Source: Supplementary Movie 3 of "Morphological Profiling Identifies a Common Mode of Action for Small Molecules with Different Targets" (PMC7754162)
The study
The authors use the cell painting assay, which stains cell components and measures many image features, to compare small molecules with known and unknown activities. They then follow up selected reference compounds in human osteosarcoma U-2OS cells, which are large, flat and grow as a monolayer.

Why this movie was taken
It is one of six live-cell movies, one of a DMSO control and five of compounds. Here the cells were treated with 30 µM roscovitine, a kinase (CDK) inhibitor. Grey is the transmitted-light image of the cells; red is propidium iodide in the medium, which marks dead cells. Single panel, IncuCyte S3 imaging, one image every 2 h; the printed clock runs from 0 h to 3 d 2 h (74 h). Field 1.75 x 1.29 mm; scale bar 400 µm.

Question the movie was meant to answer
How do the growth, division, shape and survival of the cells develop over about three days with this compound?

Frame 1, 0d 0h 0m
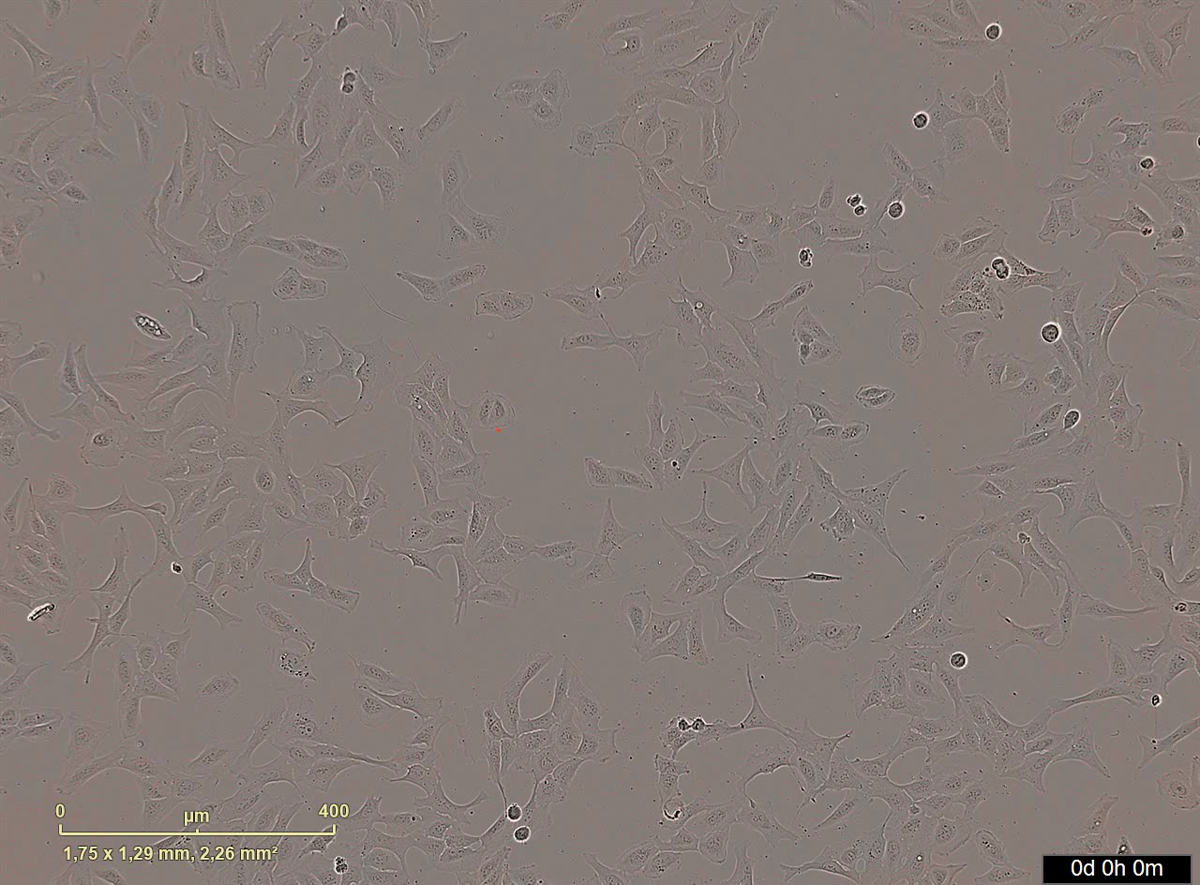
These U-2OS cells form an adherent, proliferating population at the start of the test, with much open substrate still available for growth. Most are flat and polygonal or spindle-shaped, anchored by thin lamellae and tapering processes, and the close-up resolves oval nuclei with dark nucleoli, the sites of ribosome production. Normally such cells crawl, grow, and divide roughly once a day; to divide, each one loosens its adhesions, rounds up, splits, and respreads as two daughters. The scattered round, refractile cells are probably in mitosis, and closely apposed small pairs could be recent daughters, although a single frame cannot separate these from loosely attached or dying cells.

Roscovitine competes with ATP in cyclin-dependent kinases. From other work, blocking CDK2 and CDK1 hinders DNA replication and entry into mitosis, while at tens of micromolar inhibition of CDK7 and CDK9 can also suppress transcription by RNA polymerase II, depleting short-lived survival proteins. In U-2OS, growth was halved at about 14 µM over 96 h [PMC5127503], so 30 µM should slow these cells. The experiment can therefore distinguish stalled proliferation from outright killing.

Propidium iodide, which reaches DNA only when the plasma membrane fails, labels almost nothing yet. This does not prove that every membrane is sound, because the first frame of the DMSO control is equally blank and the dye may not have had time to enter. One granular cluster and a few shrunken cells look stressed, a baseline rather than evidence of a drug effect.

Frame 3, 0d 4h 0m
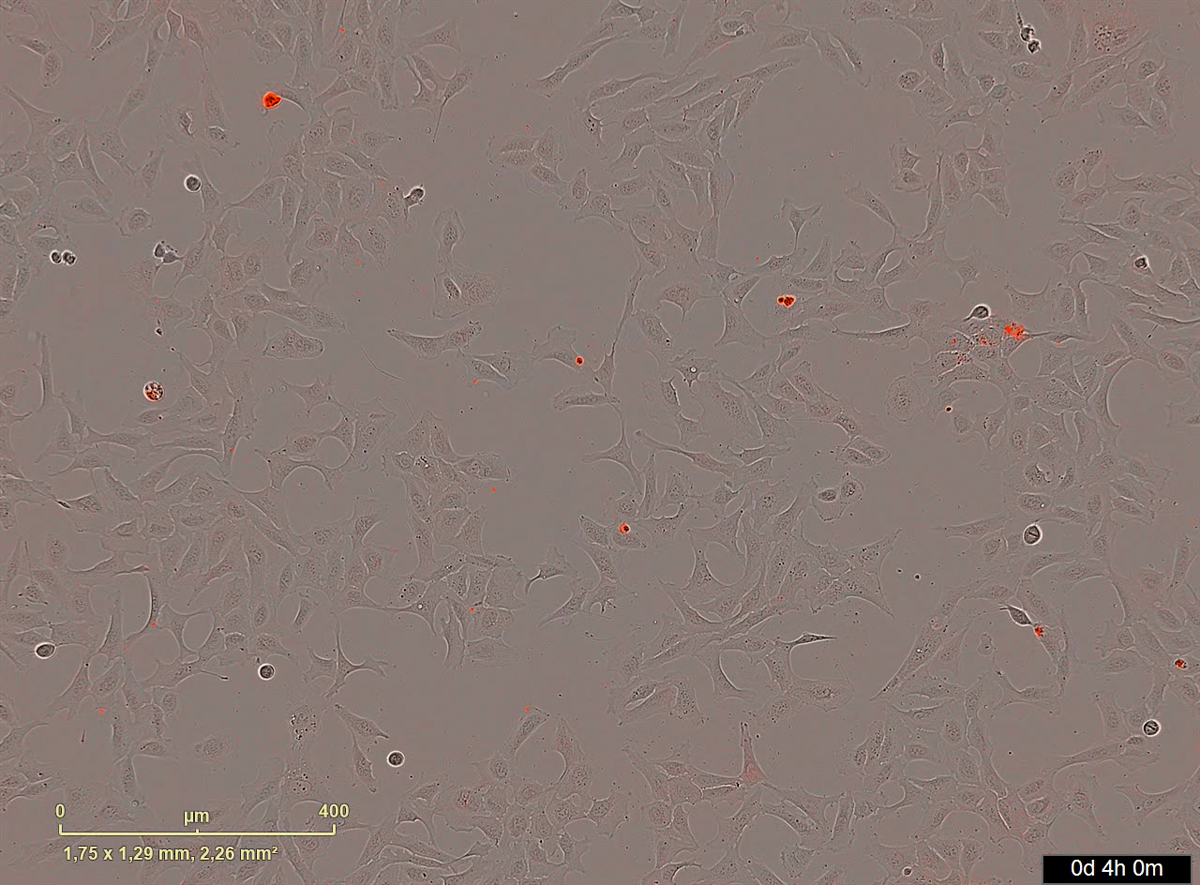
Roscovitine has not closed the gate into mitosis by 4 h. Rounded cells became scarce at 2 h but are back at 4 h. Several now show a dark bar across the cell, consistent with chromosomes aligned at a metaphase plate, so CDK1-cyclin B must still be active enough in these cells to drive entry. The DMSO control still holds about a dozen rounded cells and pairs at 2 h, so handling alone does not easily explain the lull; a transient drug delay in G2 is more likely, although one field each is little evidence. A cell pair that was closely apposed at 0 h has flattened side by side, probably as daughters respreading after cytokinesis.

Some cells now admit propidium iodide. The granular cluster and shrunken cells noted at the start were already labelled by 2 h, so part of this signal probably reports pre-existing damage as the dye took effect. One lobed cell that excluded dye at 2 h is labelled by 4 h, but the labelled number is no higher than in the DMSO control and most cells remain spread and sealed: no broad killing yet.

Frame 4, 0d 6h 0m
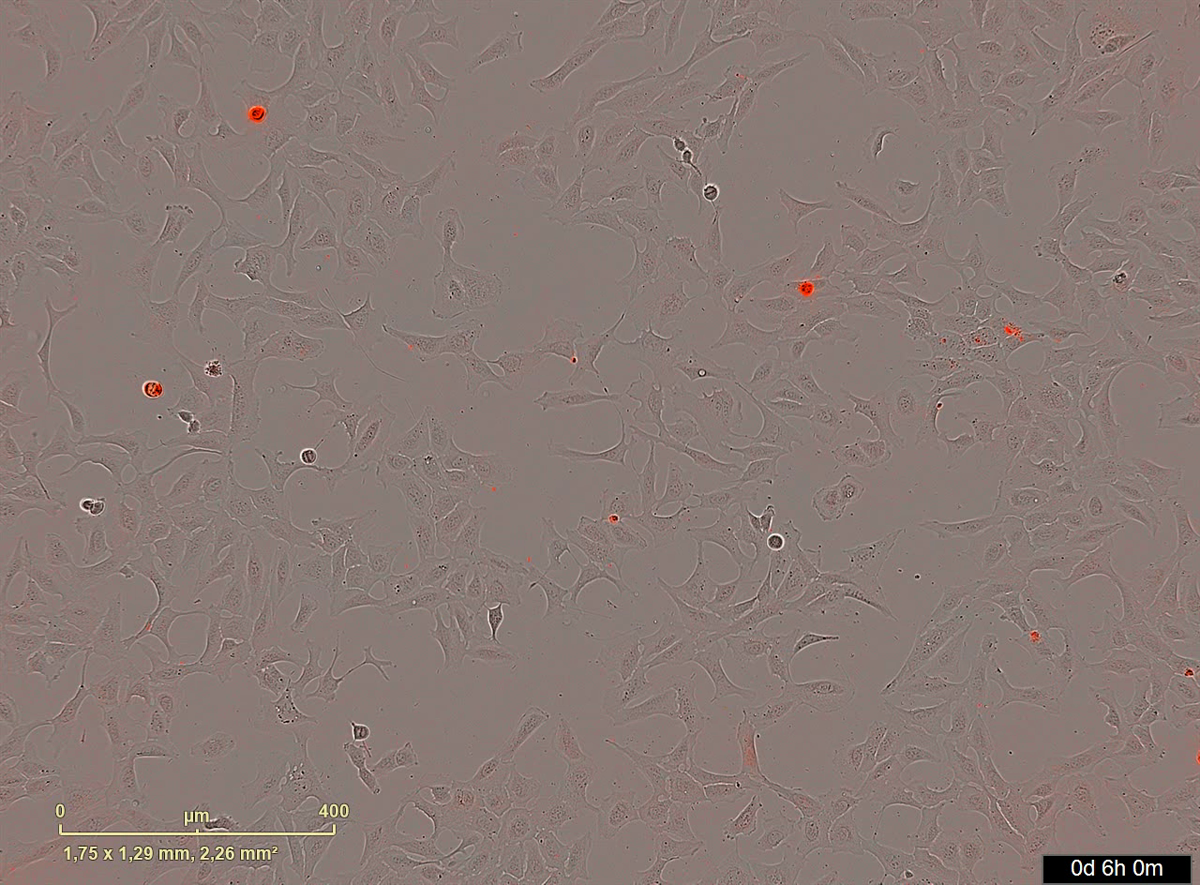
The cells are still passing through mitosis at 6 h, and now the exit shows as well as the entry. The rounded cell beside the granular cluster at 4 h is gone, and small flat cells occupy its place; the cell with a metaphase-like bar has also lost its rounded form. Both probably divided and respread, although the division itself fell between frames. Elsewhere, a likely sister pair has flattened further. A newly rounded cell carries its own dark midline bar, so entry into mitosis continues. Any CDK1 inhibition is therefore incomplete, and these cells may have already been in late G2 when dosed. Two-hour sampling cannot show whether mitosis is slowed.

Propidium iodide-positive cells have not clearly increased. One previously lobed positive body is now a single round mass, perhaps a dead cell swelling. A newly rounded, knobbly cell still largely excludes dye; if it is blebbing, it could be early apoptosis, when the membrane remains sealed. Most cells stay spread and intact, so cytotoxicity remains sporadic.

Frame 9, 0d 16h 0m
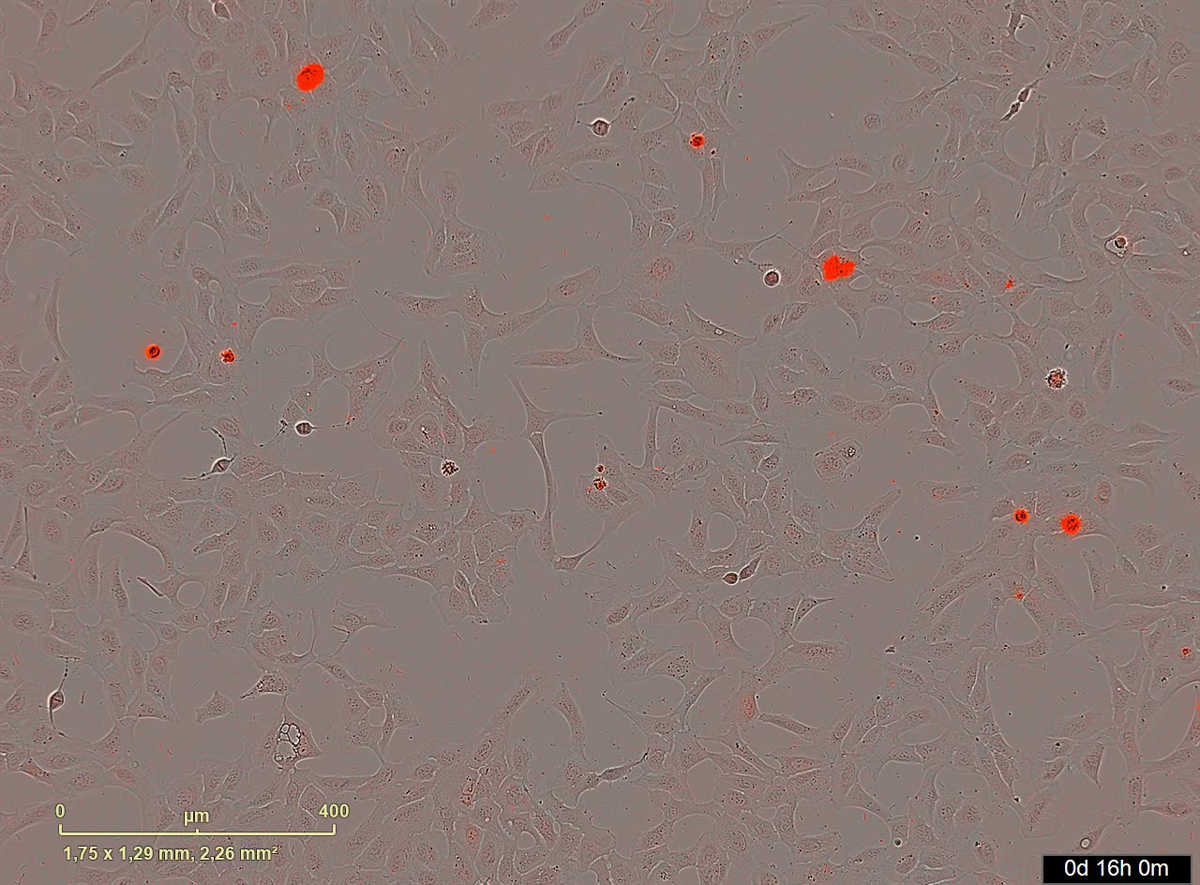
The culture is now dividing and losing cells at the same time. Rounded cells thin out at 8-10 h, then reappear at 12 h along with tight pairs that look like daughters just after cleavage, most of which have respread by 14 h. Fresh round cells, several with metaphase-like bars, and an attached pair remain at 16 h. The DMSO control keeps about a dozen mitotic figures at 8 h, so the lull here probably reflects roscovitine holding cells back before mitosis. A late-G2 reserve at dosing no longer easily explains the later divisions: these cells probably crossed G2/M under the compound, so CDK1 is slowed rather than fully blocked.

The knobbly cell suspected of early apoptosis at 6 h let in only traces of propidium iodide until 10 h, then labelled clearly by 12 h. Blebbing before membrane failure fits apoptosis with secondary necrosis. Several other cells turned positive at 10-12 h, and two knobbly, only faintly labelled cells at 16 h may follow. One spread cell has swollen a row of small vesicles into large vacuoles between 8 and 16 h, possibly from endolysosomal stress. Deaths remain scattered, at about ten labelled bodies, the same as in the DMSO control, and most cells are flat and intact.

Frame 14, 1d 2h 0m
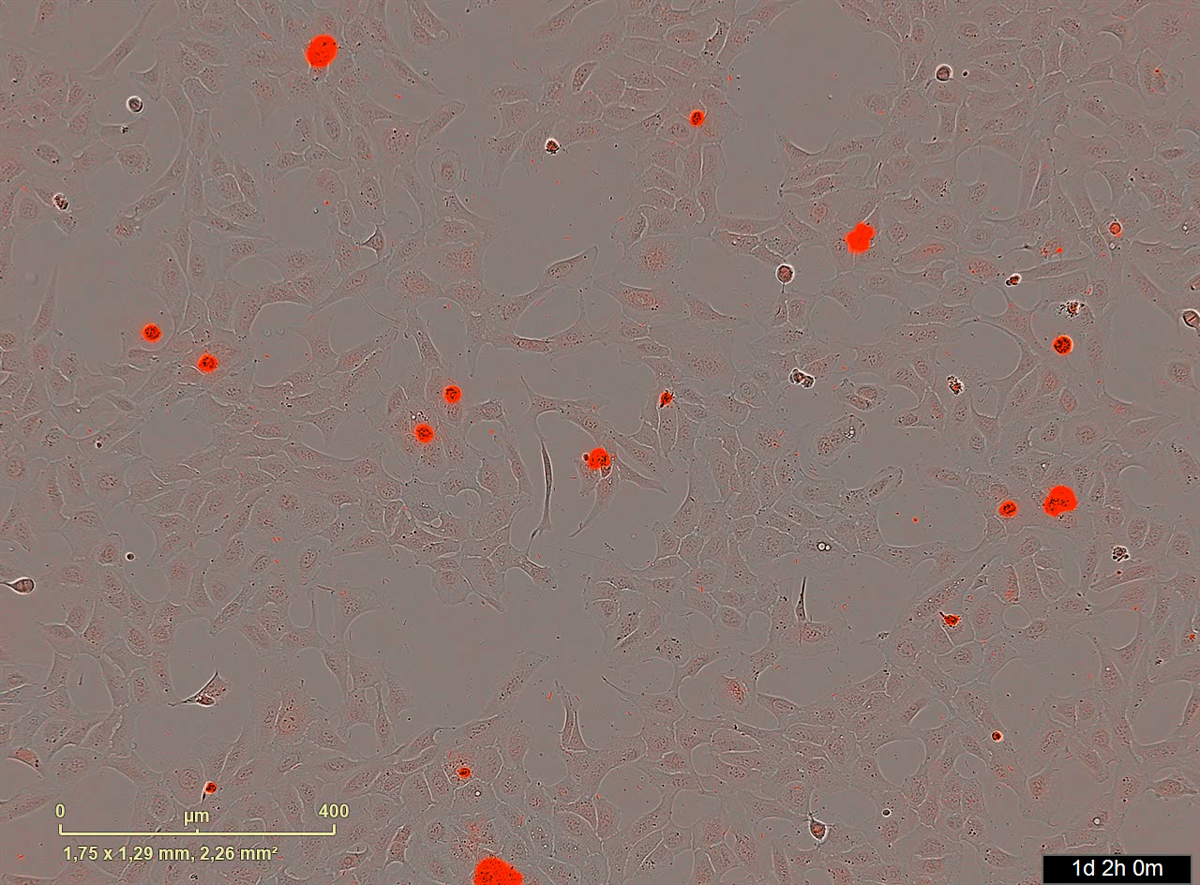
The population is still growing under roscovitine, but more slowly than untreated cells, and apoptosis-like death is rising alongside it. Rounded cells become more frequent at 18-22 h, many with metaphase-like bars, and a tethered pair seen at 22 h has lost its rounded form by 24 h, leaving two flat neighbours, probably daughters. With round cells still present at 26 h and the sheet denser, CDK1 activity remains sufficient for division. The DMSO control, however, has filled most of its open ground by 26 h while wide gaps remain here, so fewer cells have been added.

The two knobbly cells flagged at 16 h both lost membrane integrity, one by 18 h and the other during 20-22 h, supporting apoptosis followed by secondary necrosis. Discrete propidium iodide-positive cells roughly double, from about ten at 16 h to eighteen at 26 h, while the control stays near ten. Several new knobbly cells still exclude dye. Reduced CDK9-dependent transcription could deplete survival proteins such as MCL-1, but this is a guess. The large dead mass at the lower edge drifted into view.

The vacuolated cell lost its large vacuoles between 20 and 22 h and stayed spread, so that stress was reversible.

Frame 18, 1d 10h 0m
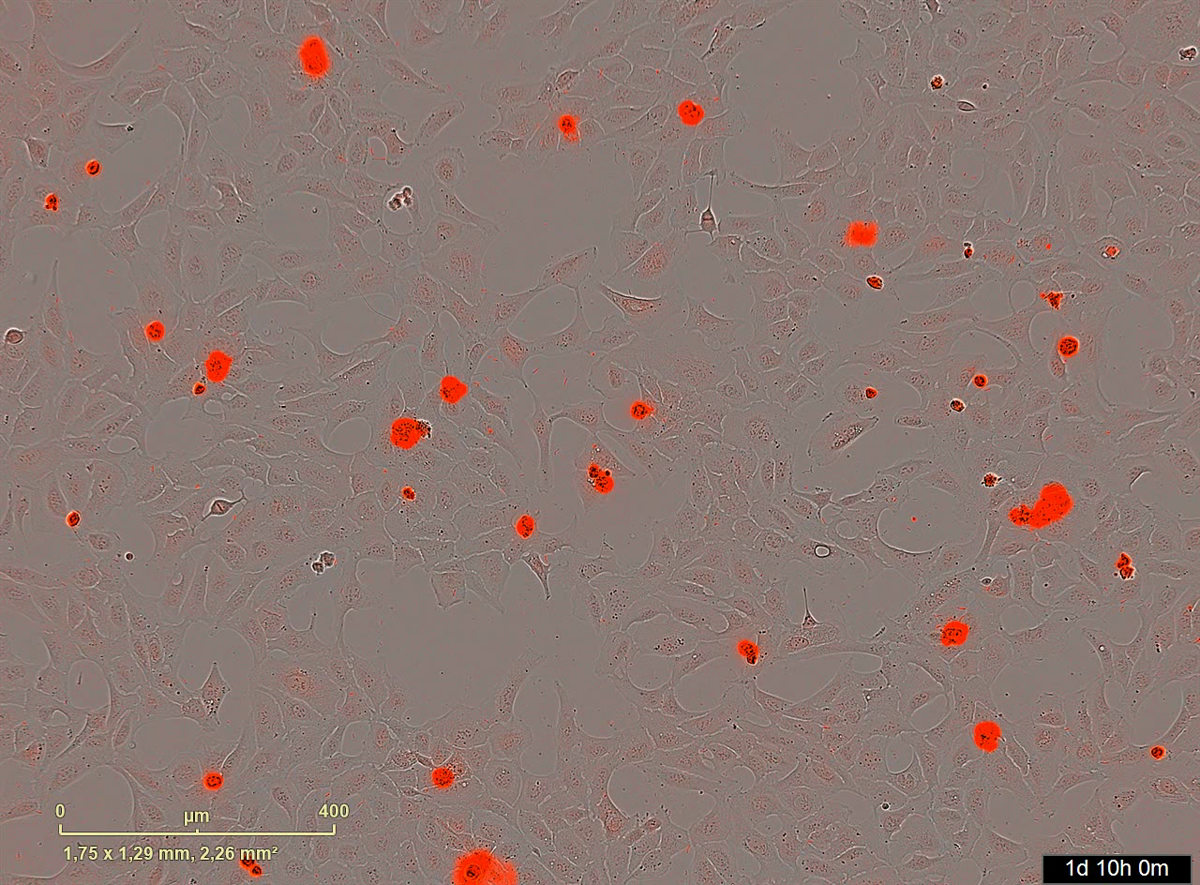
Death is now catching up with proliferation: discrete propidium iodide-positive bodies double from about eighteen at 26 h to thirty-seven, twice the number in the DMSO control although that sheet is denser, so the compound is probably killing some cells. The sheet still fills in slowly, while open gaps persist that the control has largely closed. The final steps of dying are fast. One knobbly, dye-excluding cell at 26 h is compact and labelled by 28 h, and another, sealed at 28 h, is labelled by 30 h. Apoptosis passing into secondary necrosis remains the best fit. Some small labelled bodies later become broad with frayed edges, probably through swelling and spilled chromatin, although saturated signal may exaggerate their size.

CDK1 is still not fully blocked. At 28 h, at least four rounded cells show metaphase-like bars. Three lose their rounded form by 30 h and flat cells occupy their places, consistent with division. The fourth's position holds a knobbly cluster by 32 h, perhaps death during or just after mitosis, though 2 h sampling leaves its identity uncertain. Fewer mitotic-like cells remain at 34 h, but this could be another lull. Most cells remain spread and sealed, so killing is asynchronous.

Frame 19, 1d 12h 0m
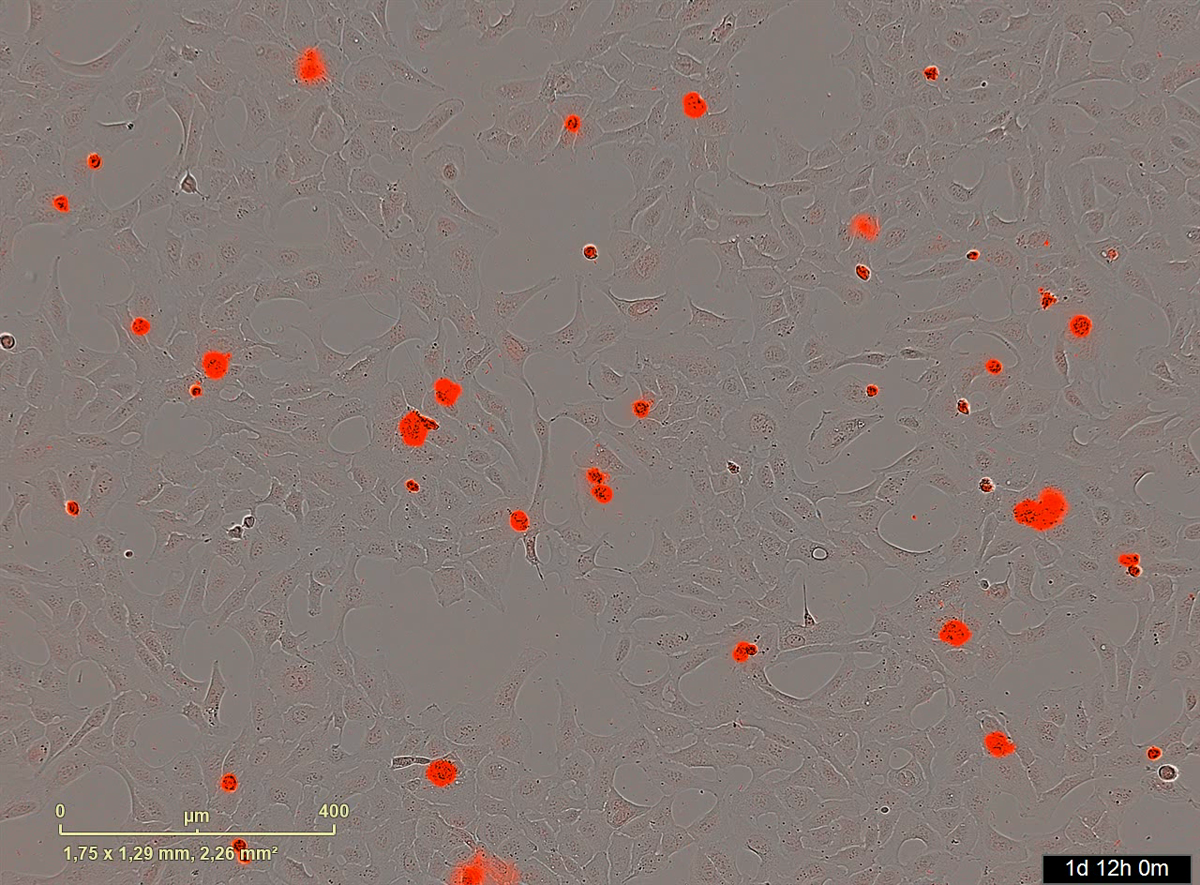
Roscovitine-treated cells continue to die, but this interval mostly shows cells already committed to death losing their membrane barrier. A knobbly cell near the upper edge, only faintly stained at 34 h, now takes up much more propidium iodide, and a dying pair near the right edge also brightens; another beside an open gap was already labelled by 34 h. A further knobbly cell nearby remains only partly labelled, so permeabilization is not equally fast in every cell. A spread-out region near the centre has gained a small, shrunken cell that still largely excludes dye, probably the next apoptotic candidate.

Some older corpses are fading and fraying while compact younger ones stay bright, consistent with DNA breaking down or dispersing. The count of labelled bodies at any one time will therefore increasingly understate cumulative death.

Mitosis is sparse, whereas the DMSO control holds well over ten mitotic figures at 36 h. A new smooth, round cell at the lower right may be entering it, while the tethered, barred cell seen at 34 h has lost that form, perhaps by dividing and respreading. Two hours is too short to show whether the sheet is still filling.

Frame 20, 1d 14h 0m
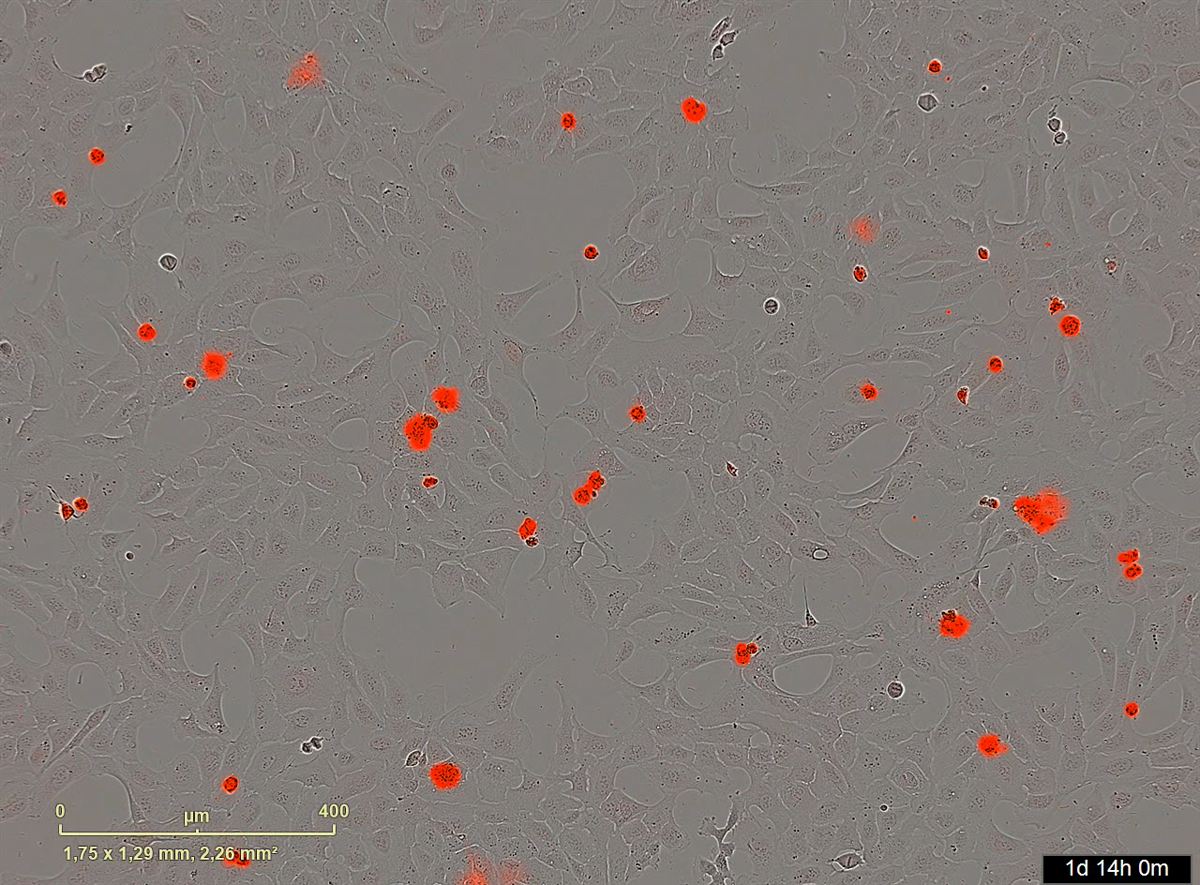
The cells have re-entered mitosis in a small wave, so the sparse division at 36 h was a lull rather than arrest. Several cells that were flat 2 h ago are now smooth and round. One right of centre in the close-up area, one in the upper left and one in the lower right carry a dark midline bar consistent with a metaphase plate. Tight dye-excluding pairs in the upper right and lower left are probably new daughters. Enough CDK1 activity therefore persists for mitotic entry at 38 h. Loose synchrony could explain the waves; the DMSO control shows no matching trough at 36 h, although chance in one field remains possible.

Death continues alongside division. The shrunken cell flagged near the centre at 36 h now takes up some propidium iodide, supporting its apoptotic reading, and a knobbly, partly labelled cell has appeared beside a corpse at the left. Older corpses lose more signal as their DNA probably disperses, so the labelled count still understates cumulative loss. Gaps remain open.

